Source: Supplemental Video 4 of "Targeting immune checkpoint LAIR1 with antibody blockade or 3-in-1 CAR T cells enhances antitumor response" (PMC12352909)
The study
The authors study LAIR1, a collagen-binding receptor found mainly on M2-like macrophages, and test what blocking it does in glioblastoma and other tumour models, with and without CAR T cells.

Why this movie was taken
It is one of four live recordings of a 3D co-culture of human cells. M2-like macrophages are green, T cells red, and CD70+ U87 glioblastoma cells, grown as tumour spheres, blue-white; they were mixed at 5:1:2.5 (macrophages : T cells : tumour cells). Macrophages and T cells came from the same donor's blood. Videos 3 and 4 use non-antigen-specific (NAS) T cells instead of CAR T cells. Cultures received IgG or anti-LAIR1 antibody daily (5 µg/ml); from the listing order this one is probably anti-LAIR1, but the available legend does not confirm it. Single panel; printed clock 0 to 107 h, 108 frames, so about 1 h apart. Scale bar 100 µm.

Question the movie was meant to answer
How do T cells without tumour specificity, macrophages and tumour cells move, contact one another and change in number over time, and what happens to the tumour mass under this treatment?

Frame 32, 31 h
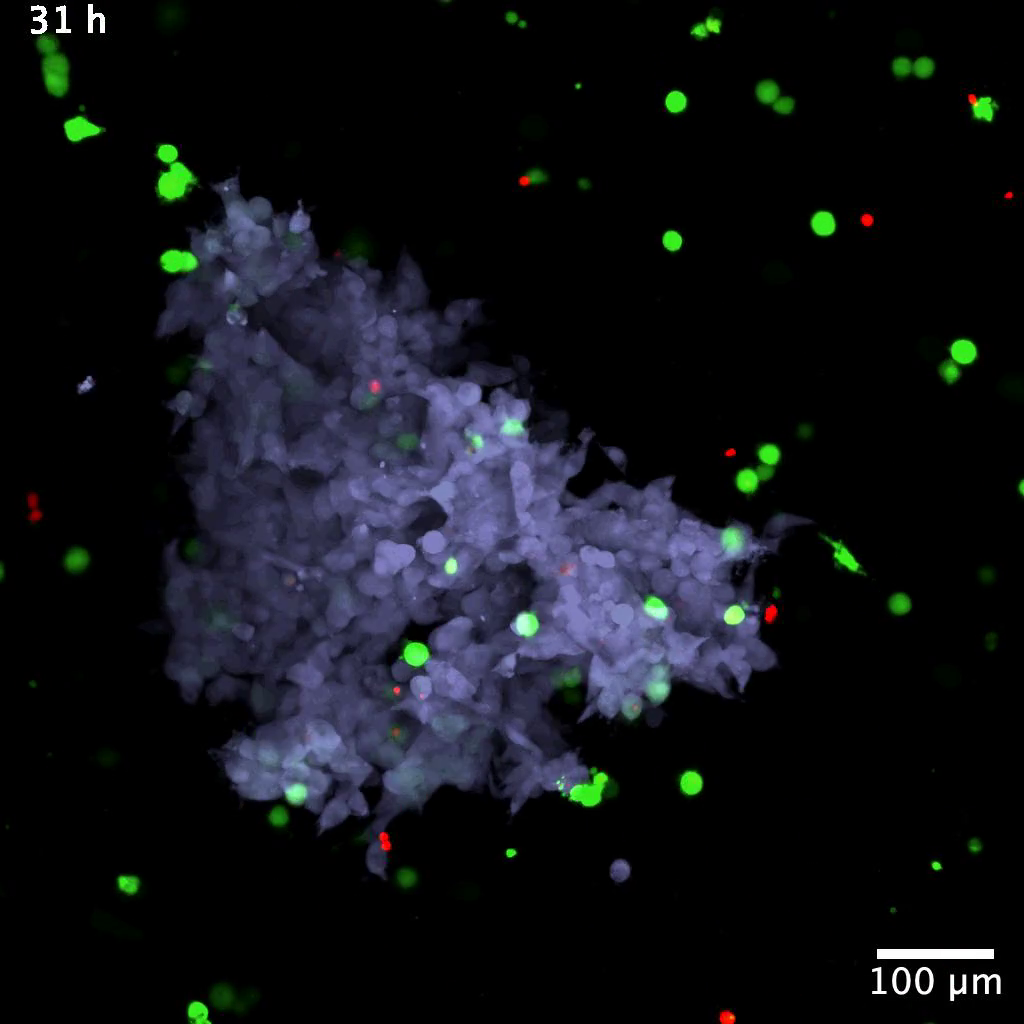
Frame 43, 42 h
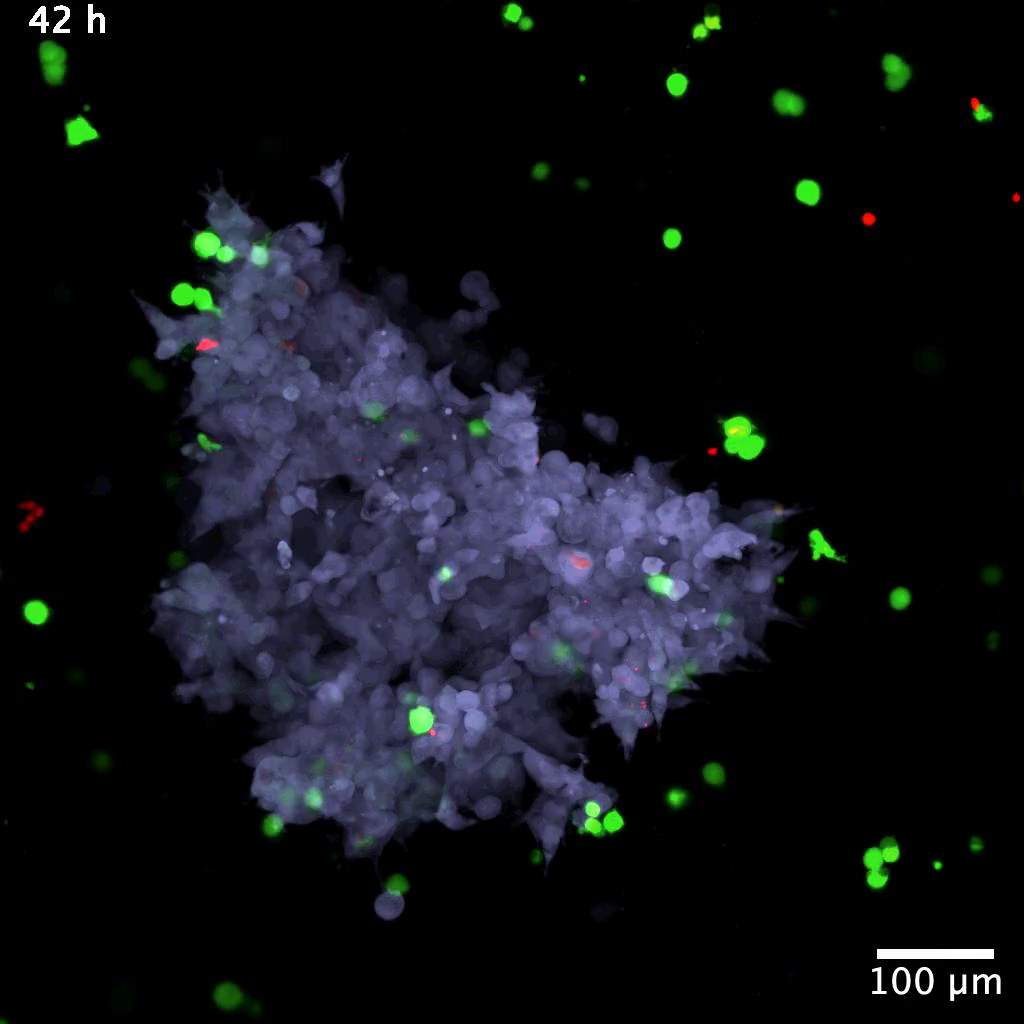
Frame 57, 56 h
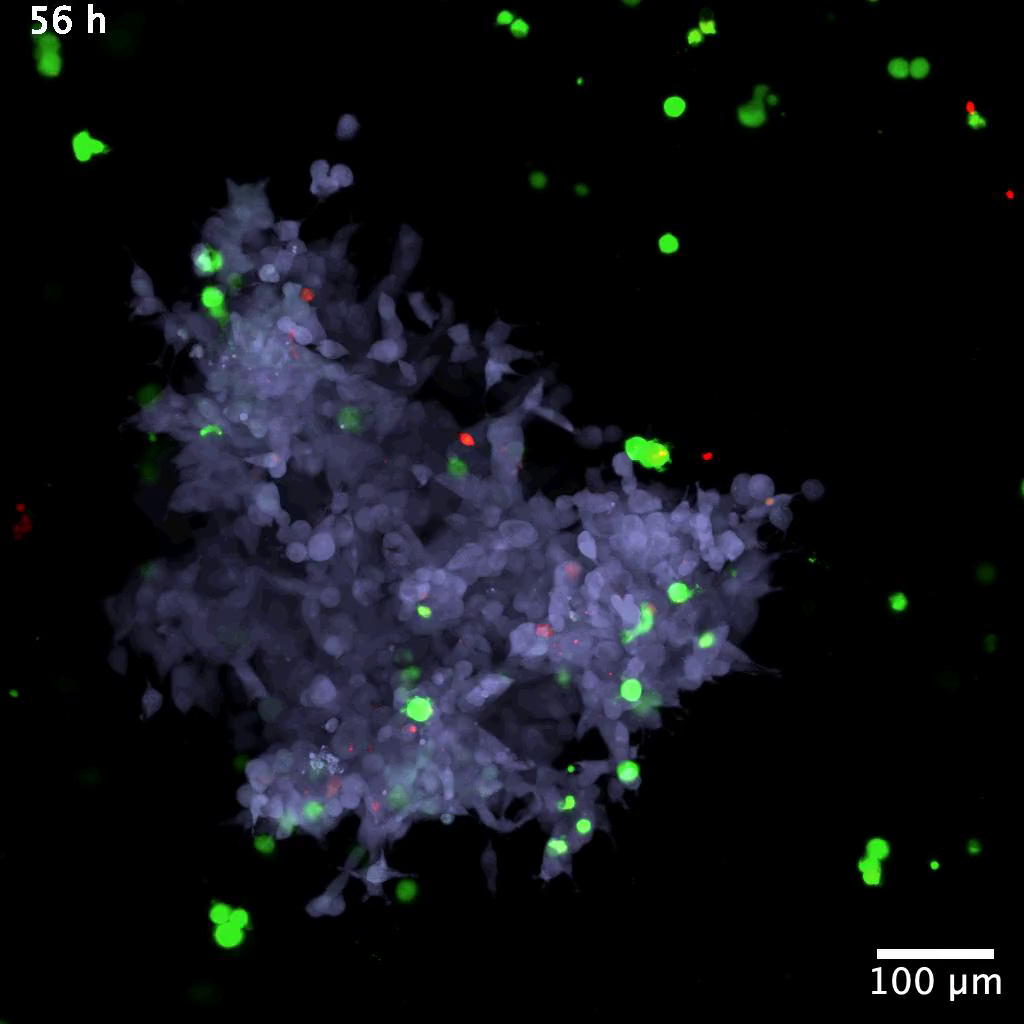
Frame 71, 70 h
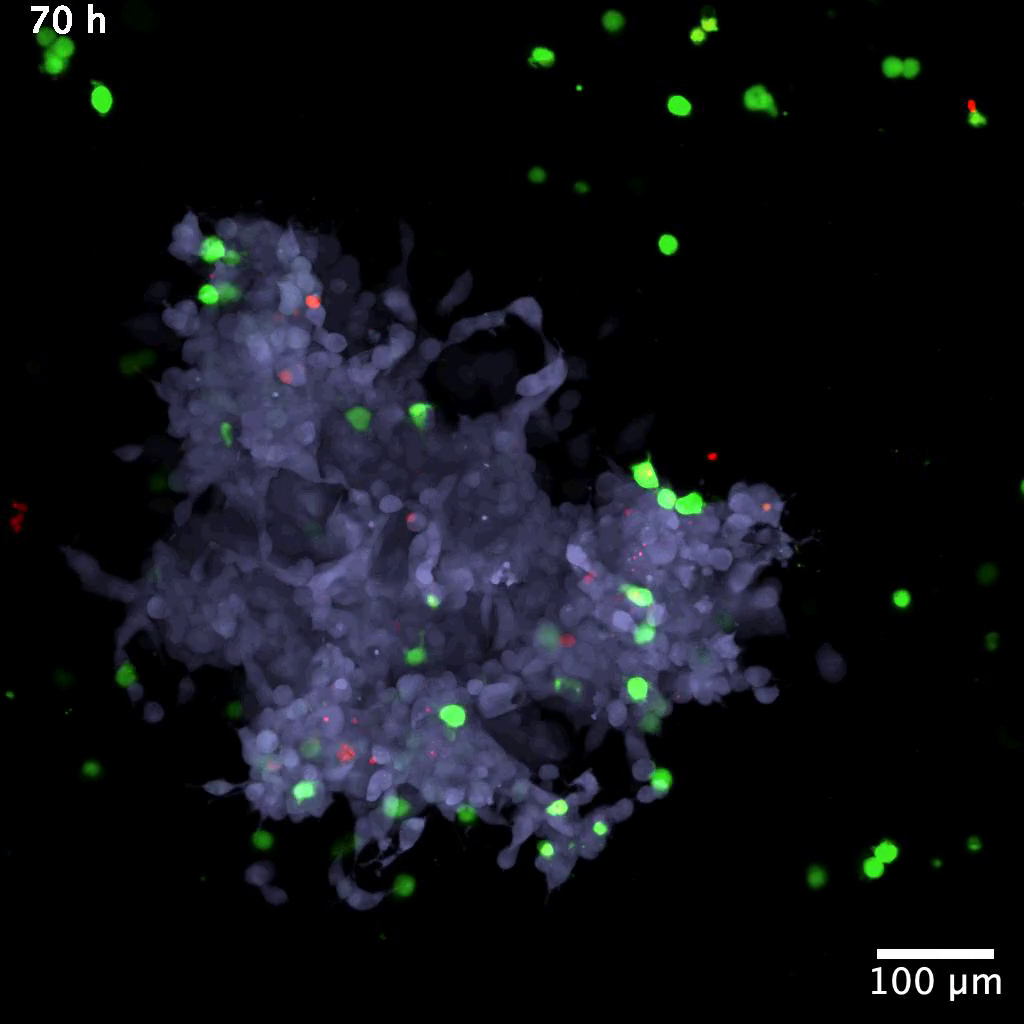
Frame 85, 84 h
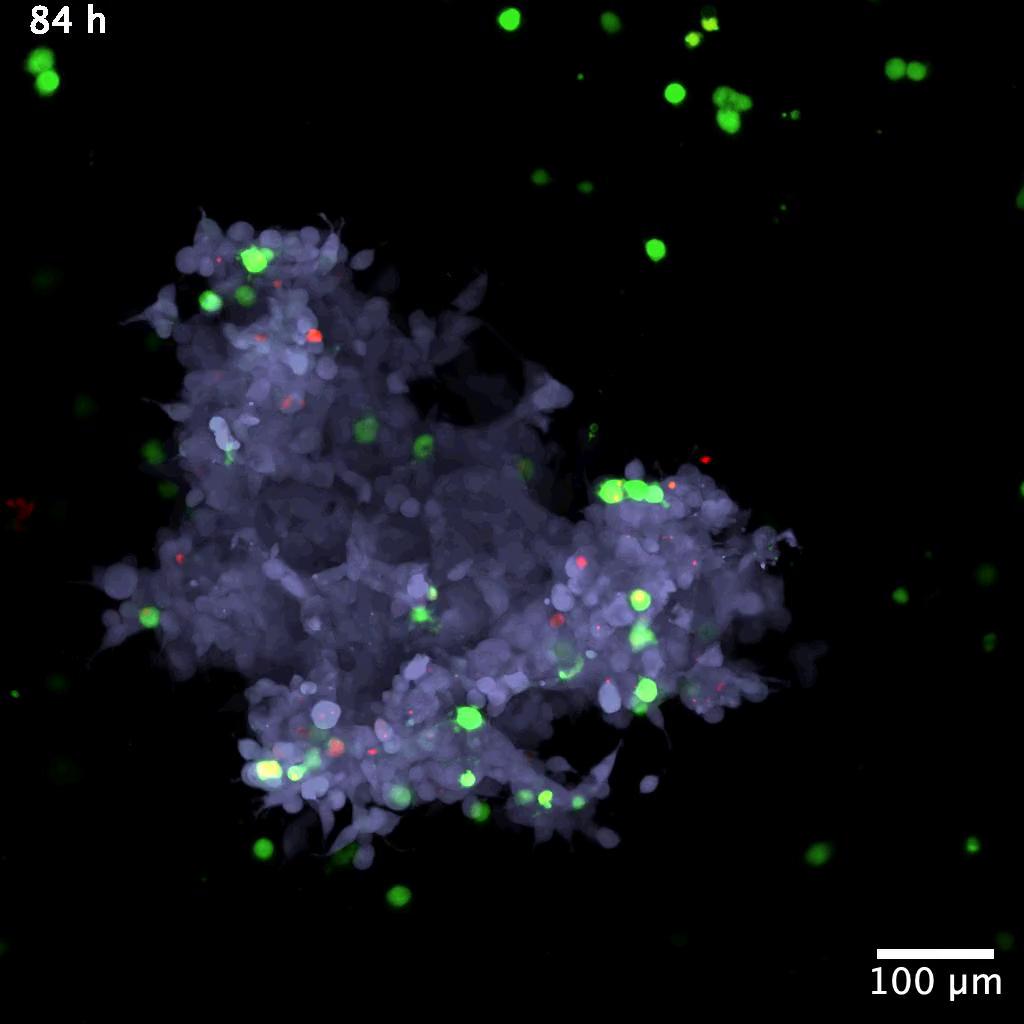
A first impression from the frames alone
A static macrophage–T cell pair seems to be picked up by a second macrophage after about 50 h. Frames: a small macrophage-labelled body and a T-cell-labelled spot stay together and barely move from about 24 to 76 h. At 79 h a larger macrophage-labelled cluster with T-cell signal occupies the site. By 82–88 h the original pair is missing, and a rounded double-labelled body lies some tens of micrometres away, persisting to 107 h. Inference: a mobile macrophage may have collected an inert pair, possibly both partners. No tumour overlies this site, so it tests engulfment more cleanly than the cells over the mass, and it would mean the M2-like cells clear T-cell remnants without touching the tumour. Hourly projections could still hide a chance arrival.

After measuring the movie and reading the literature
Macrophage group carries off one static T-cell remnant
In one event in one movie, a T cell that had stayed almost still beside a collapsed macrophage for 55 hours was carried off within about two hours by a passing group of macrophages, and the images cannot show whether it was swallowed or only stuck to them.

What could not be tested comes first. Only maximum projections are available, so whether the T cell was enclosed is unknown, and there is no death dye. The wider idea, that these macrophages clear static T-cell remnants, came out against in the count I could make: of 15 static red spots lost outside the tumour in four movies, one was seen carried on macrophages, one was ambiguous and 13 had no macrophage over them.

The single event is nevertheless real. At the upper right a round macrophage sits beside an elongated T cell from about clock 16 h. From 23 h it becomes irregular, later shrinking to about half its area, and the pair then hardly moves: about 10 um in 55 h. At 78 h a green body enters from the right, with no red spot in its visible part. At 79 h a macrophage group covers the pair. At 80 h the site is empty and the red spot is on the group, about 34 um further on; it stays on the group for the next two frames. Tumour and debris shift by no more than 3 px. The group then sits at the edge for four frames, and a similar group with one red spot is present in all 21 remaining frames. That it is the same group is inferred.

Carriage is seen; engulfment is not. The red spot is wholly within the outline in 10 of 25 measured frames and partly outside in 15. Elsewhere in the same movie a group overlay a static red spot for several hours and a red spot then lay clear of it, so overlap can reverse. Yellow colour is also weak evidence, because debris with no visible T cell beside it turns yellow.

No other movie gave a clear repeat (0 of 3), and a similar pair in Video 3 was still there at the end. One event supports no treatment claim. By the legend and the order of tumour areas this movie is most likely the IgG control, not anti-LAIR1.

The paper's text on this assay, Figure 3 and Supplemental Figure 8 do not report it; their overlap measure cannot separate contact from carriage. Uptake of apoptotic T cells by human macrophages is published, PMC10789802 being the nearest paper opened, with PMC4686065 and PMC5319838 close. What remains is one example of late carriage of a mixed remnant. The authors' z-stacks at 78-90 h could decide between sticking and swallowing.

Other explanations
1) Attachment or dragging without engulfment (about 50%): fits edge positions and the persistent compact spot; does not conflict with the inside frames. 2) Chance overlap in depth while the pair left by itself (about 8%): 13 of 15 static spots were lost with no macrophage over them, so loss alone proves nothing; against it, the label here was followed on the group. Off-tumour macrophage coverage is about 0.6%. 3) A different, already double-labelled group at frame 88 (about 15%): would affect frames 88-108 only. The group entering at 79 had no red spot in its visible part, but the rest was outside the field. 4) Drift or stage shift: rejected. 5) Colour change: real for the green body (R/G 0.25 to 0.47, whole live macrophages about 0.24-0.27); debris at (701-710,25) with no visible T cell beside it also reaches 0.51-0.55. It does not explain the discrete red spot. 6) Local gel or medium disturbance as the driver: not excluded.

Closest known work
Nearest opened: PMC10789802 (passages): human monocyte-derived macrophages attach to and engulf apoptotic primary T cells; same cell pair; differs in induced apoptosis, 1-3 h, fixed-cell imaging cytometry. PMC4686065 (passages): primary human macrophages engulf apoptotic Jurkat T cells in 20-30 min with a live movie. PMC5319838 (passages): live imaging of human macrophages internalising dead infected macrophages. PMC7612538 (abstract only): live tracking of corpse clearance in fly embryos. PMC11718817 (opened, keyword search only, no match): spheroid model of macrophage and T-cell motility. What is left as new is one example: carriage, by a macrophage group in 3D gel, of a T cell that had sat with a collapsed macrophage for 55 h. I found no paper showing that, but the search was limited to ten title/abstract queries.

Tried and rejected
Drift: rejected. Dye transfer specific to the T cell's neighbour: not supported, since other debris reddens too. General clearance rule: came out against; 1 of 15 lost static spots was carried, 1 ambiguous, 13 with no macrophage over them. Phagosome-like green void: not consistent; green in the red spot was above its surroundings at frames 81, 90, 91 and below at 80, 82, 83. Possible repeats at Video 2 (998,579) and Video 1 (629,88): no carried label seen. Automated 'red touching green nearby' flag at Video 2 (761,103): false, the T cell had only moved. Static pair in Video 3 (880,330): still present at frame 108 although a macrophage came alongside.

